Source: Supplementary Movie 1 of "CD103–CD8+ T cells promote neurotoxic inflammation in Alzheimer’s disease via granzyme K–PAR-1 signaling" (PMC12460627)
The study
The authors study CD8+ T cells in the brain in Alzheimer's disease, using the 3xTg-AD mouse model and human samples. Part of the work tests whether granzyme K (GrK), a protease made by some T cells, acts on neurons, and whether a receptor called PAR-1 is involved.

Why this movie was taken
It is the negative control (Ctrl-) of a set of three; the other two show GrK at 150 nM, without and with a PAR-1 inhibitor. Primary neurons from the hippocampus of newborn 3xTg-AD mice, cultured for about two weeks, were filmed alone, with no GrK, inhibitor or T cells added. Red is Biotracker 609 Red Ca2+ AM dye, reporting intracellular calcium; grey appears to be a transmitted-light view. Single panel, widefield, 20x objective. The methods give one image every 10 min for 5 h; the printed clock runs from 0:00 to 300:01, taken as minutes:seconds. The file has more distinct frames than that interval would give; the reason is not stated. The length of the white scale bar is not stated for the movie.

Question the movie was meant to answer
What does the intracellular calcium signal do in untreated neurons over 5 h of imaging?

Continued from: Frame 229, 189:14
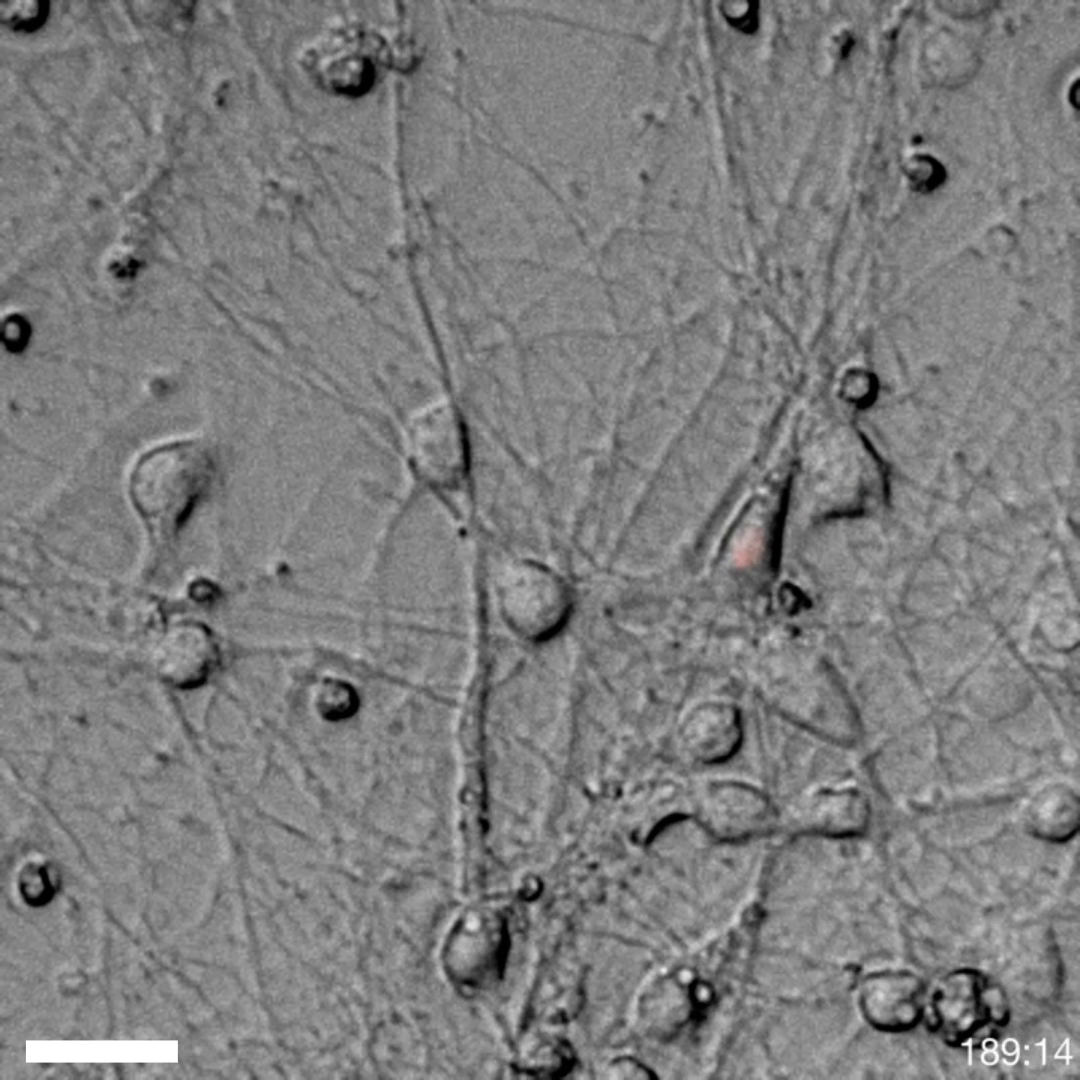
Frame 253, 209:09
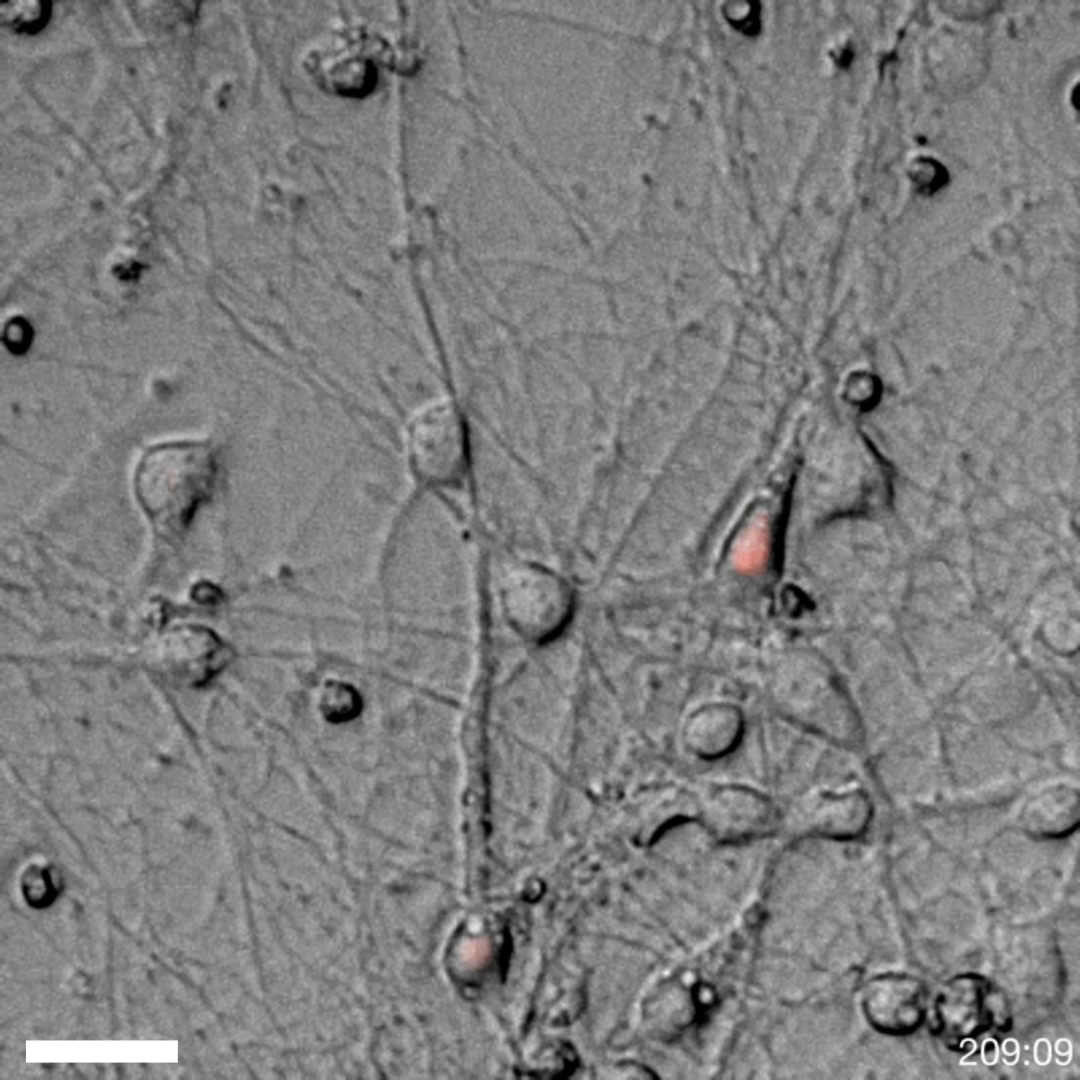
A second neuron now leaves the quiet baseline: the lower soma at the end of the thick vertical neurite shows a trace of Biotracker signal near 191 min and a clear one by about 202 min, when the pear-shaped soma on the left also shows a first trace. The wedge-shaped cell brightens at both samplings too, making five rises in a row, so isolated brief transients are now an unlikely explanation. Calcium is probably building up slowly where clearance falls behind entry or store release, without GrK. These cells are well apart, with silent somata between them, which argues against simple cell-to-cell spread. A shared stress from culture, AD background or light exposure could reach the most vulnerable cells first, but gradual dye accumulation remains possible.

The process above the central cluster fails along its remaining length: the smooth upper rod seen up to about 189 min is replaced near 191 min by thin, wavy, beaded strands. Neurite fragmentation or the unravelling of a bundle fits this, and the rest of the field keeps its sharpness.

None of the signal-bearing somata visibly swells or blebs. The granular soma on the left stretches rightward again, and the small soma beside the flat cell smooths into an oval. The thick vertical neurite remains continuous.

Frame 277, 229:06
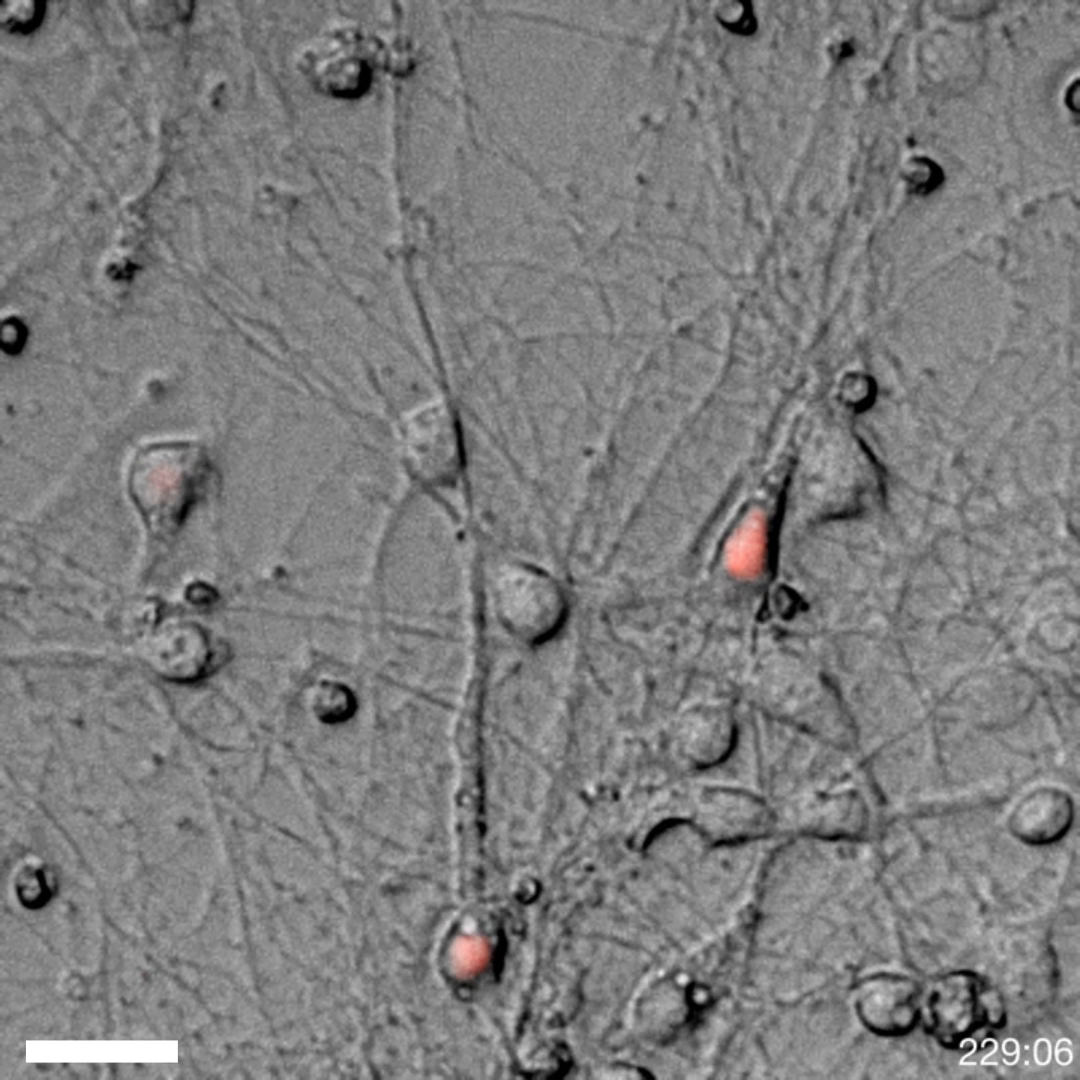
The pear-shaped soma on the left now clearly joins the calcium rise: its Biotracker signal, a bare trace near 202 min, strengthens just after 209 min and again by about 221 min. The wedge-shaped cell and the lower soma brighten at both samplings too, making seven and four successive rises. These cells are far apart and begin at different times, which favours each slowly losing calcium balance over a wave passing between neighbours. Clearance may be falling behind entry or store release under shared culture or light stress, though gradual dye accumulation could give the same staggered rise. The signal stays within somata, without visible swelling or blebbing.

The small soma beside the flat cell first elongates and looks granular, then partly rounds up beneath its upper membrane fold, yet remains below threshold. The granular soma on the left retracts its rightward stretch and rounds up. Such remodelling still does not predict which cells gain calcium signal.

The process above the cluster stays a beaded, wavy trail, so its collapse was not a passing change. On the neurite bundle beside it a dark, irregular body moves a little closer to the cluster, perhaps a retracting tip or a mobile cell fragment. The thick vertical neurite remains continuous.

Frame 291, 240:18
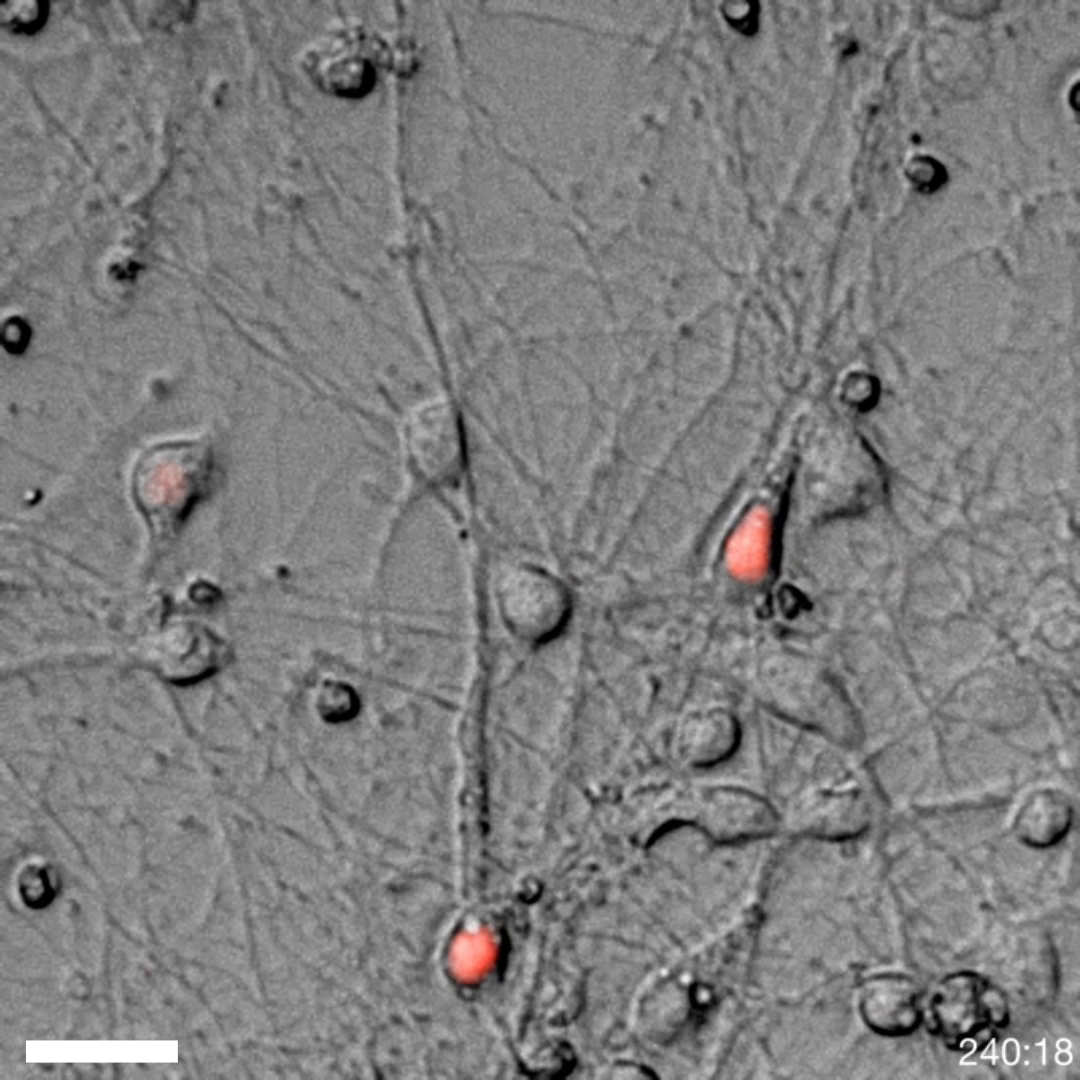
The same three neurons keep gaining calcium signal, and no further soma clearly joins them, so loss of calcium balance remains confined to a few cells. The lower soma changes most: its displayed Biotracker signal doubles just after 229 min and fills more of the soma by 240 min. Over the two samplings the pear-shaped soma also more than doubles from its faint start, and the wedge-shaped cell gains about half again. Their different levels and rates suggest that each cell's clearance falls behind at its own pace, although gradual dye accumulation still fits.

The pear-shaped soma's signal is a central patch, probably its thick nuclear region. Thin neurites hold little dye, so their lack of signal cannot rule out a rise there.

None of the three visibly swells or blebs. The granular soma on the left extends a point rightward again, while the small soma beside the flat cell becomes rounder; both stay below threshold. The process above the cluster remains a beaded trail, and the thick vertical neurite remains continuous.

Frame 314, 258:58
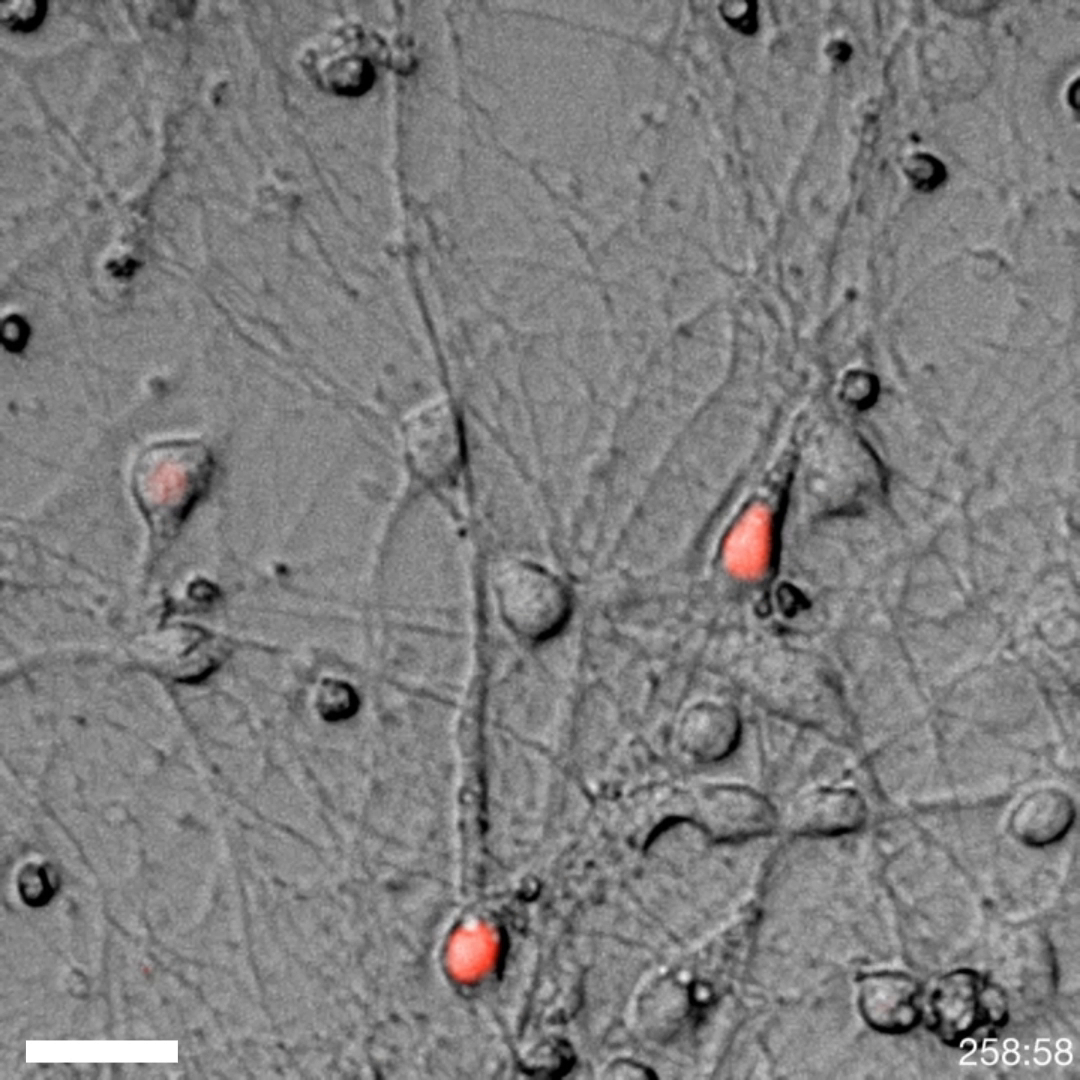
The three loaded neurons keep gaining calcium signal in the one new sampling, near 250 min: the displayed Biotracker signal rises by about a quarter in the lower soma and by nearly a fifth in the wedge-shaped and pear-shaped cells. The wedge-shaped cell gains as much in this step as in the previous ones, so clearance has not caught up with entry or store release, or dye is still accumulating.

Two new traces appear. The lower-right soma with inclusions reaches threshold over a small patch, perhaps a fourth cell beginning to rise. A tiny spot beside crossing neurites at the lower left, well away from any soma, also lights up; calcium or dye in a varicosity or cell fragment could explain it. None of the loaded somata swells or blebs.

The flat cell's tapered lower corner loses its sharp edge while its left lower margin stays clear, probably through local spreading or thinning, although a focus shift could contribute. The small soma beside it becomes round with only a faint upper knob, and the granular soma on the left narrows toward its right-hand process. These cells stay below threshold, so reshaping still proceeds apart from detectable calcium gain. The thick vertical neurite remains continuous.

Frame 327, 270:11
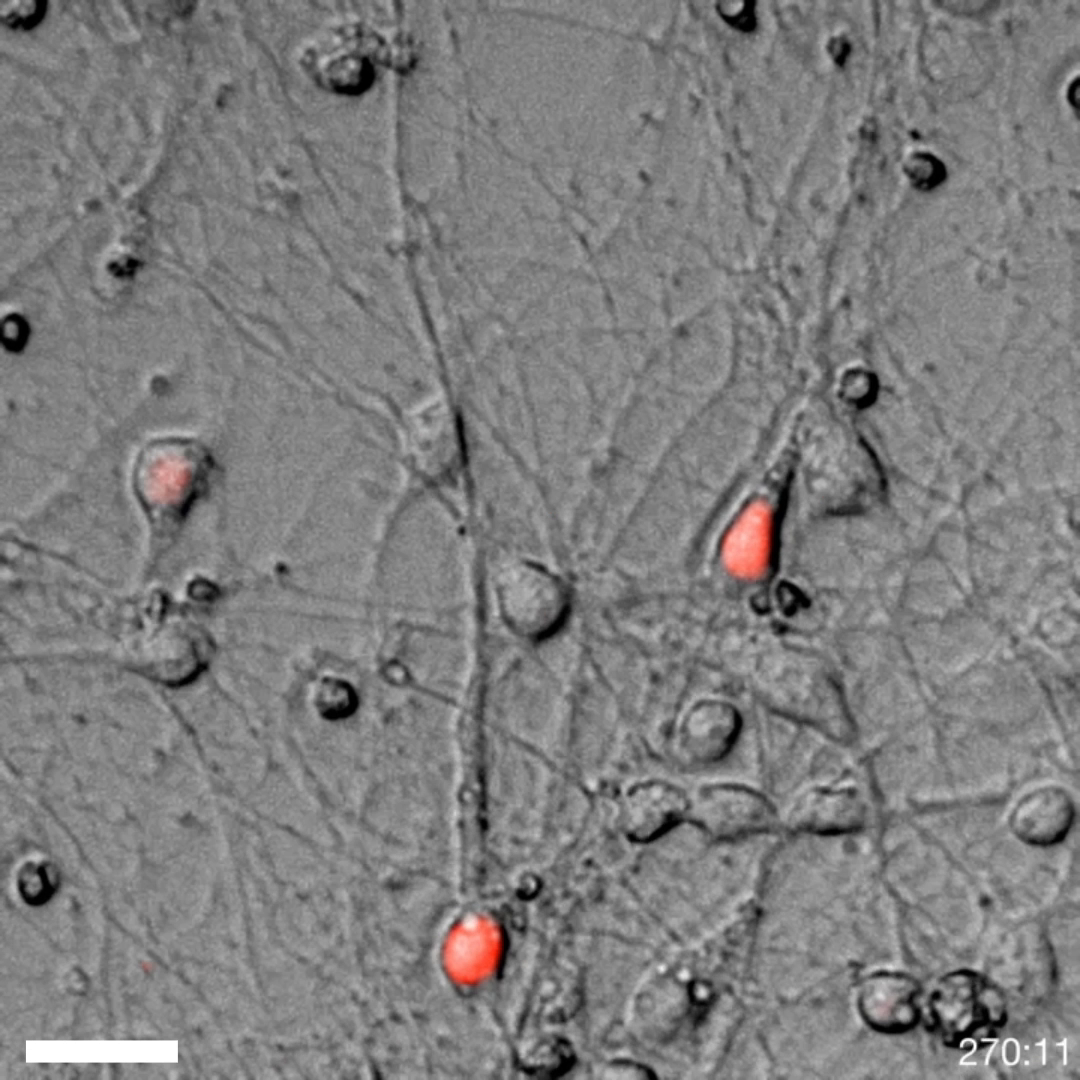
The granular soma on the left may have lost the thin process that pulled it rightward. Near 260 min the stretch next to the soma is faintly present; by 270 min it has faded, the soma is rounder and shifted left, and a small ring-like bulb ends the remaining stretch attached to the thick vertical neurite. A tensed process breaking, with its cut end sealing as a bulb, would look like this. The fading alone is weak evidence, since the same stretch faded near 220 to 230 min and returned, so a new growth tip, a passing varicosity or a focus change is also possible. The soma stays below the Biotracker threshold.

Calcium or dye accumulation continues: over the two samplings the displayed signal rises by about 40% in the lower soma and 14% in the wedge-shaped cell, while the pear-shaped soma holds near 260 min and then gains half again by 270 min. The faint patch in the lower-right soma with inclusions enlarges in the later sampling, strengthening the case for a fourth cell.

In that sampling, the arched cell's granular left end gathers into a compact round body, perhaps by contraction, and the flat cell regains its pointed corner, so its softening was reversible. The thick vertical neurite remains continuous.

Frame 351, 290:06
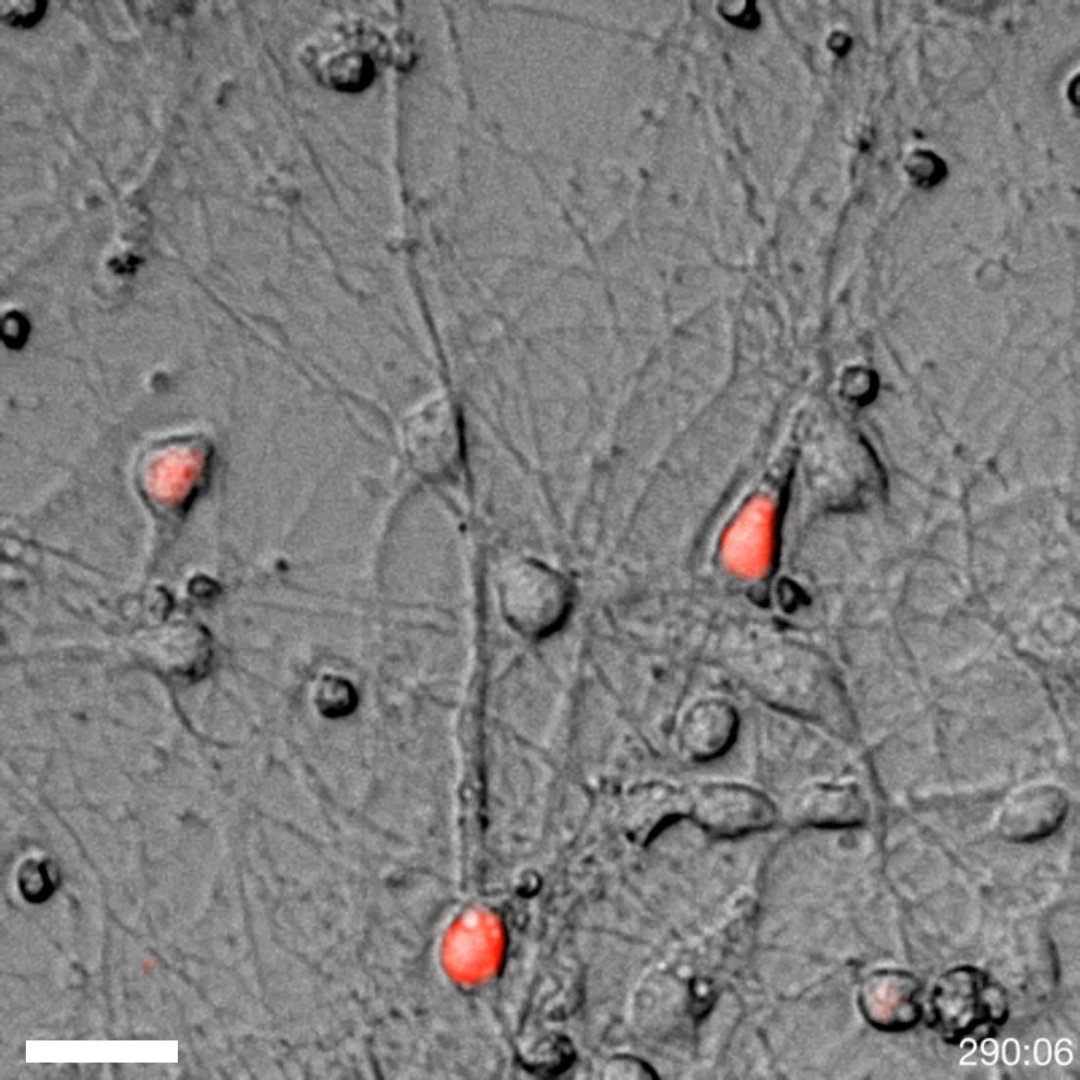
A fourth cell has now joined the calcium rise: the lower-right soma with inclusions gains faint but clear Biotracker signal over two samplings, confirming the earlier trace. The pear-shaped soma more than doubles its displayed signal, which spreads toward its upper right margin. The wedge-shaped cell and the lower soma each gain about another fifth, mostly near 280 min, with smaller steps by 290 min; parts of them are near the top of the display range, so true slowing is uncertain. This staggered recruitment without GrK still suggests cells losing calcium balance individually, though dye accumulation remains possible. None visibly swells or blebs, and most somata stay below threshold.

By 280 min, the bulb beside the thick vertical neurite has disappeared, leaving a bright bump on the neurite's margin, as if the tip had been drawn in. By 290 min a thin strand again leads from the neurite toward the granular soma. Retraction of a broken process still fits the bulb's loss, but a process that moved or passed out of focus fits the returning strand. The arched cell's compact left end then flattens and its lower edge draws into a crescent, so its contraction was reversible. The thick vertical neurite remains continuous.

